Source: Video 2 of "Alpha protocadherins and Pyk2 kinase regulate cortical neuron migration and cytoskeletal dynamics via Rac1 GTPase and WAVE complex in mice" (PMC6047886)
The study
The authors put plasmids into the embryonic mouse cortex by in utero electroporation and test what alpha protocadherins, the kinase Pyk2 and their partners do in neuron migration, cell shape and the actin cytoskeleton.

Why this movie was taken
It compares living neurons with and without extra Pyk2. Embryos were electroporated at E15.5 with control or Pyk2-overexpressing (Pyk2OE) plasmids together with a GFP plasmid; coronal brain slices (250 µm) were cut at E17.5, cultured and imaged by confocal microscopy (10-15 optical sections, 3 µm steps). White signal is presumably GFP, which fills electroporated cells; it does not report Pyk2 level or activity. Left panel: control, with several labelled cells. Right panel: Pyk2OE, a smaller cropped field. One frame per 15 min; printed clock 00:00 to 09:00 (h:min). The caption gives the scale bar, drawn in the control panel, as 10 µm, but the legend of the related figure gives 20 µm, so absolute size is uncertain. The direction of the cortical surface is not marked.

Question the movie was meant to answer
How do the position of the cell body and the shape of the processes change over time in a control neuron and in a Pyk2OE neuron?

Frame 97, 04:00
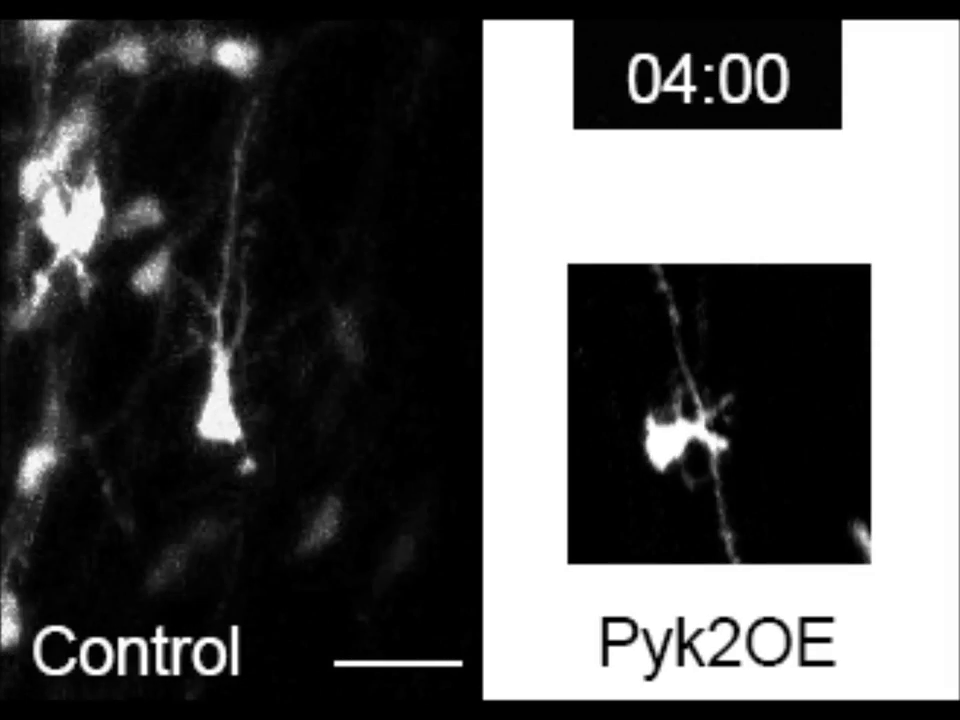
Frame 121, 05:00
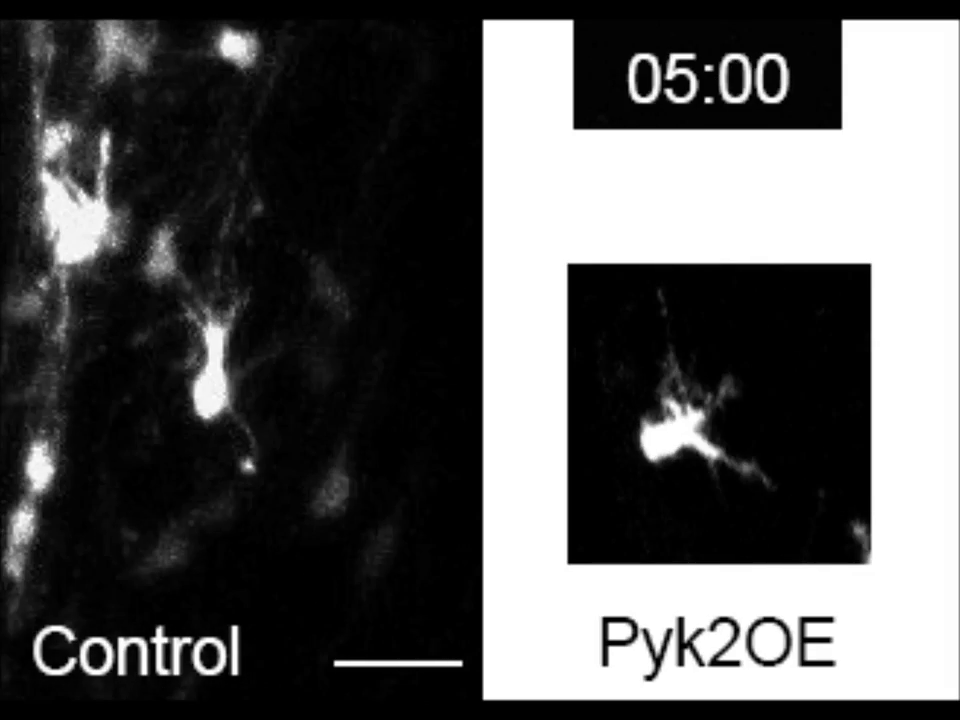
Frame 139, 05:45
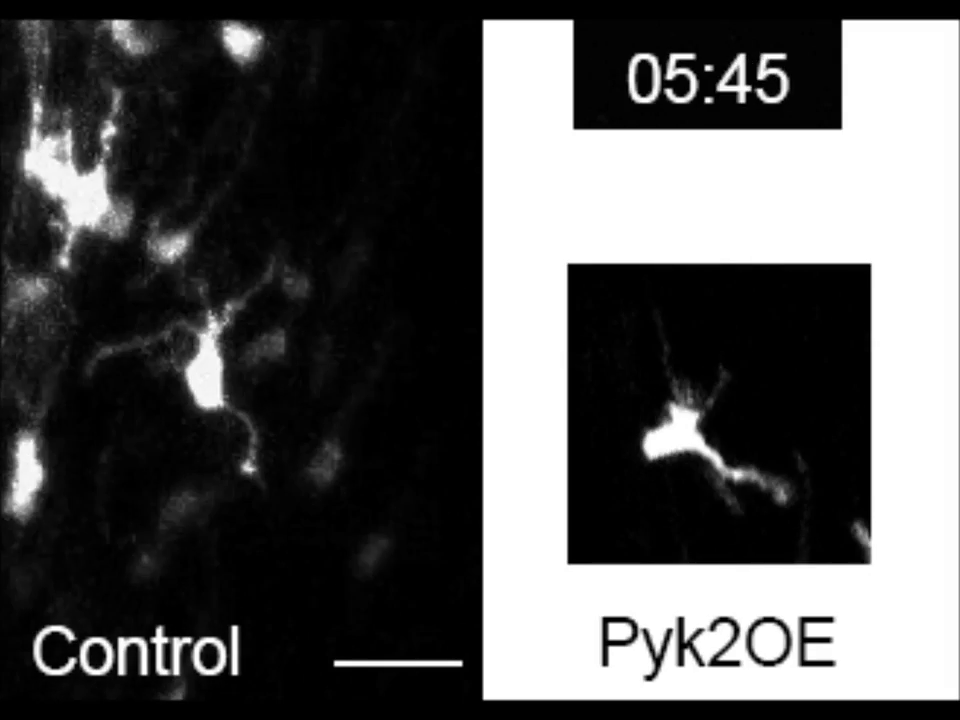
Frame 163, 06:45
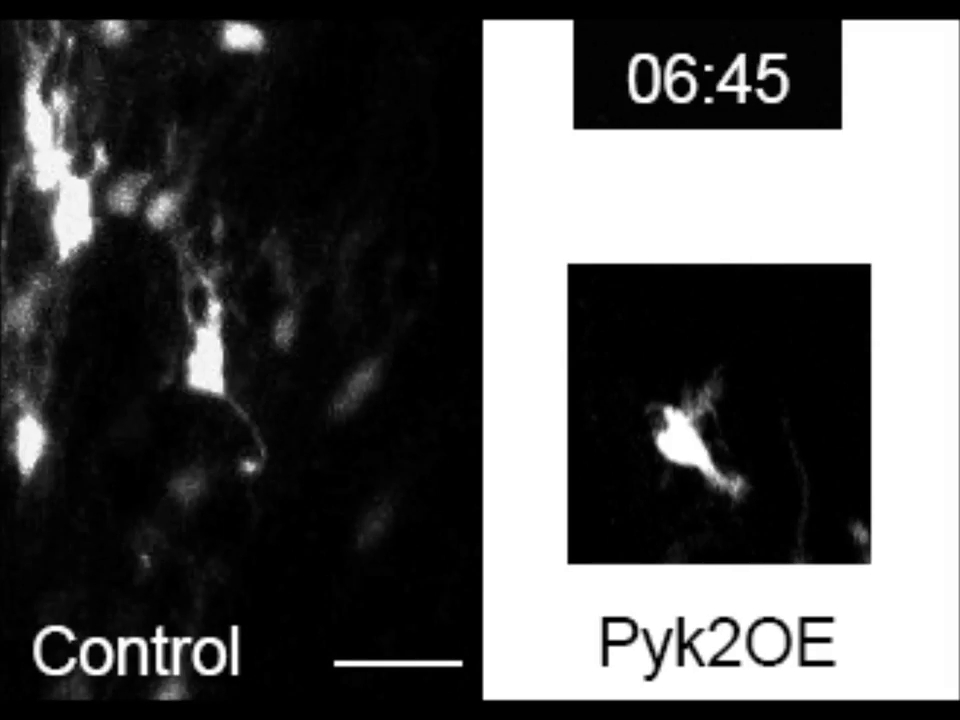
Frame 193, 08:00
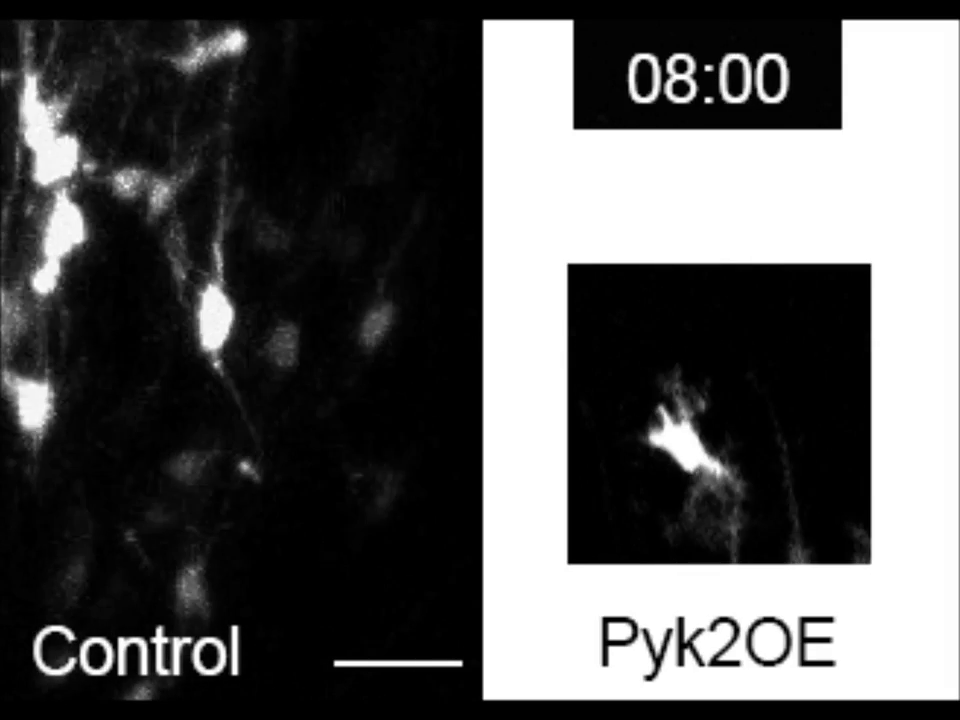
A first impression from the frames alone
The losing fork arm seems to end on a migrating neighbour for about five hours. Seen: from 03:45 a branch of the control neuron arcs to a dim neighbour's soma. In most frames to about 08:00 a thin line still joins that soma to the same side of the fork, although both cells move. The neighbour becomes triangular around 04:15, with a corner toward the branch, and pauses at about 04:30-06:00 before moving on. The notes treat this arm only as a losing leading branch. Inference: it may persist because it adheres to the neighbour, or part of it may be the neighbour's own trailing process. Either would change the fork reading: the soma could be choosing between a process on the tissue scaffold and a contact with another neuron. Known: protocadherins and adhesion kinases act at cell contacts. A projection of sections 3 µm apart cannot prove contact.

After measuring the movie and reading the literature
Neuron's side branch seems to meet a neighbour
In a slice of embryonic mouse cortex, a side branch of one migrating neuron twice appears to join a dimmer moving neighbour, breaks in between and finally runs past it, so a five-hour attachment is not supported, while a passing touch and simple overlap in a flattened image cannot be told apart.

The test that matters, whether the branch and the neighbour lie in one optical plane, cannot be run on this projection. What follows concerns one neuron and one neighbour.

A migrating cortical neuron settling on one leading process throws out several side branches. The first reader saw one end on a dimmer migrating neighbour for about five hours and suggested that adhesion kept it.

Seen: a branch arcs to the neighbour at 03:45. The darkest point on the joining path beats every rotated target in 9 of 22 images from 03:45 to 09:00, in two episodes: 4 of 5 images at 04:30-05:30, and 5 of 6 at 06:15-07:30 (largely stable to the exclusion radius). A fixed bead and 37 distinct images exclude drift and repeated frames.

Also seen: the join is no better than chance at 05:45-06:00, when the arm looks faint and broken up and another branch extends elsewhere. The arm that follows has a new shape. From 08:30 the link is weak, and at 09:00 the arm can be traced past the neighbour rather than to it (33 against 13 grey levels). A continuous five-hour ending is therefore contradicted.

Evidence for contact should not be hidden. The links are brighter than chance direction predicts. A right-hand branch that also seems to end on a dim soma, and later extends beyond it, has a weaker link, so it only partly shows how overlap can mislead. Later arm and neighbour positions correlate weakly (r 0.27-0.51, not significant), and their steps do not, with only 10-11 steps.

The neighbour's pause is real: 16 px/h at 04:30-06:00, 44 before and after. But it speeds up while the second link is mostly present, and is slow again to 09:00, after that link fades. Speed does not track the link. At 05:15 the neighbour's lower process is a separate line, against the arm being its trailing process; its leading process may contribute to the first arc.

The other three movies cannot test this. Figure 3H shows the same neuron with the neighbour in view, and labels only neurites. The nearest review opened describes multipolar neurons extending and retracting processes; others describe contacts with axons, radial glia and Cajal-Retzius cells.

Inferred: overlap during ordinary branch remodelling is somewhat likelier (about 55%) than a passing contact (about 35%). Adhesion as the cause of branch survival is untested, and lasting adhesion is not supported.

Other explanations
1) Real but passing contact, once or twice, for about 1 h each (04:30-05:30, 06:15-07:30 or later) (about 35%). For: bright links in 9 of 13 images in that span; the neighbour is slow at 04:30-06:00 (16 px/h) and again at 07:00-09:00. Against: it moves fast (44 px/h) at 06:00-07:00, while the second link is present in most images, and the second slow stretch outlasts the link. No plane information.

2) The line is partly the neighbour's own process (about 7%). For: its leading process reached towards the fork at 02:00-02:30, and may contribute to the thin 03:45 arc. Against, for a trailing process: at 05:15 a separate line leaves it to the lower left while the arm goes lower right (peaks x=154 and x=199 on one row). That is one image measured; ownership needs two colours.

3) Lasting adhesion that preserves the arm for about five hours (about 3%). Against: the 05:45-06:00 break and reshaping, loss from 08:30, and bypass at 09:00. Whether touch lengthens a branch's life is untested: one branch, no untouched comparison set.

4) Drift, codec or repeated frames (under 1%): fixed bead and 37 distinct images.

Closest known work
PMC4231986 (opened by passage), nearest: review; multipolar cells extend and retract processes in different directions before becoming bipolar. Same: the remade side arms seen here. Differs: the passages read describe no branch meeting a migrating neighbour. What is left as new is only this one apparent meeting, which is unproven.

PMC4389351 (opened by passage): review; close contact with pre-existing efferents instructs directed axon outgrowth in excitatory cortical neurons. Same: contact with other neurons can shape polarity. Differs: axon outgrowth on axons, not a leading-branch fork on a soma.

PMC7523180 (opened by passage): review; cadherin contacts of migrating neurons with radial glia and Cajal-Retzius cells support polarity and traction. Differs: the partner is not another migrating neuron.

PMC7642122 (search opening only): leading-process branching in migrating interneurons; a different cell type.

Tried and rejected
My first draft said the link was above chance only at 04:30-05:30. The same table shows 5 of 6 images above all rotated targets at 06:15-07:30, so I withdrew that and lowered the overlap reading from 75% to 55%. It also treated the right-hand branch as an equal comparison; measured, its link is weaker. Targets at the neighbour's other positions gave no contrast. Arm angle from 03:45 to 06:00 was too noisy. Checks printed nothing; a check replaces a check. Not possible here: shared plane, process ownership, and survival of touched against untouched branches.

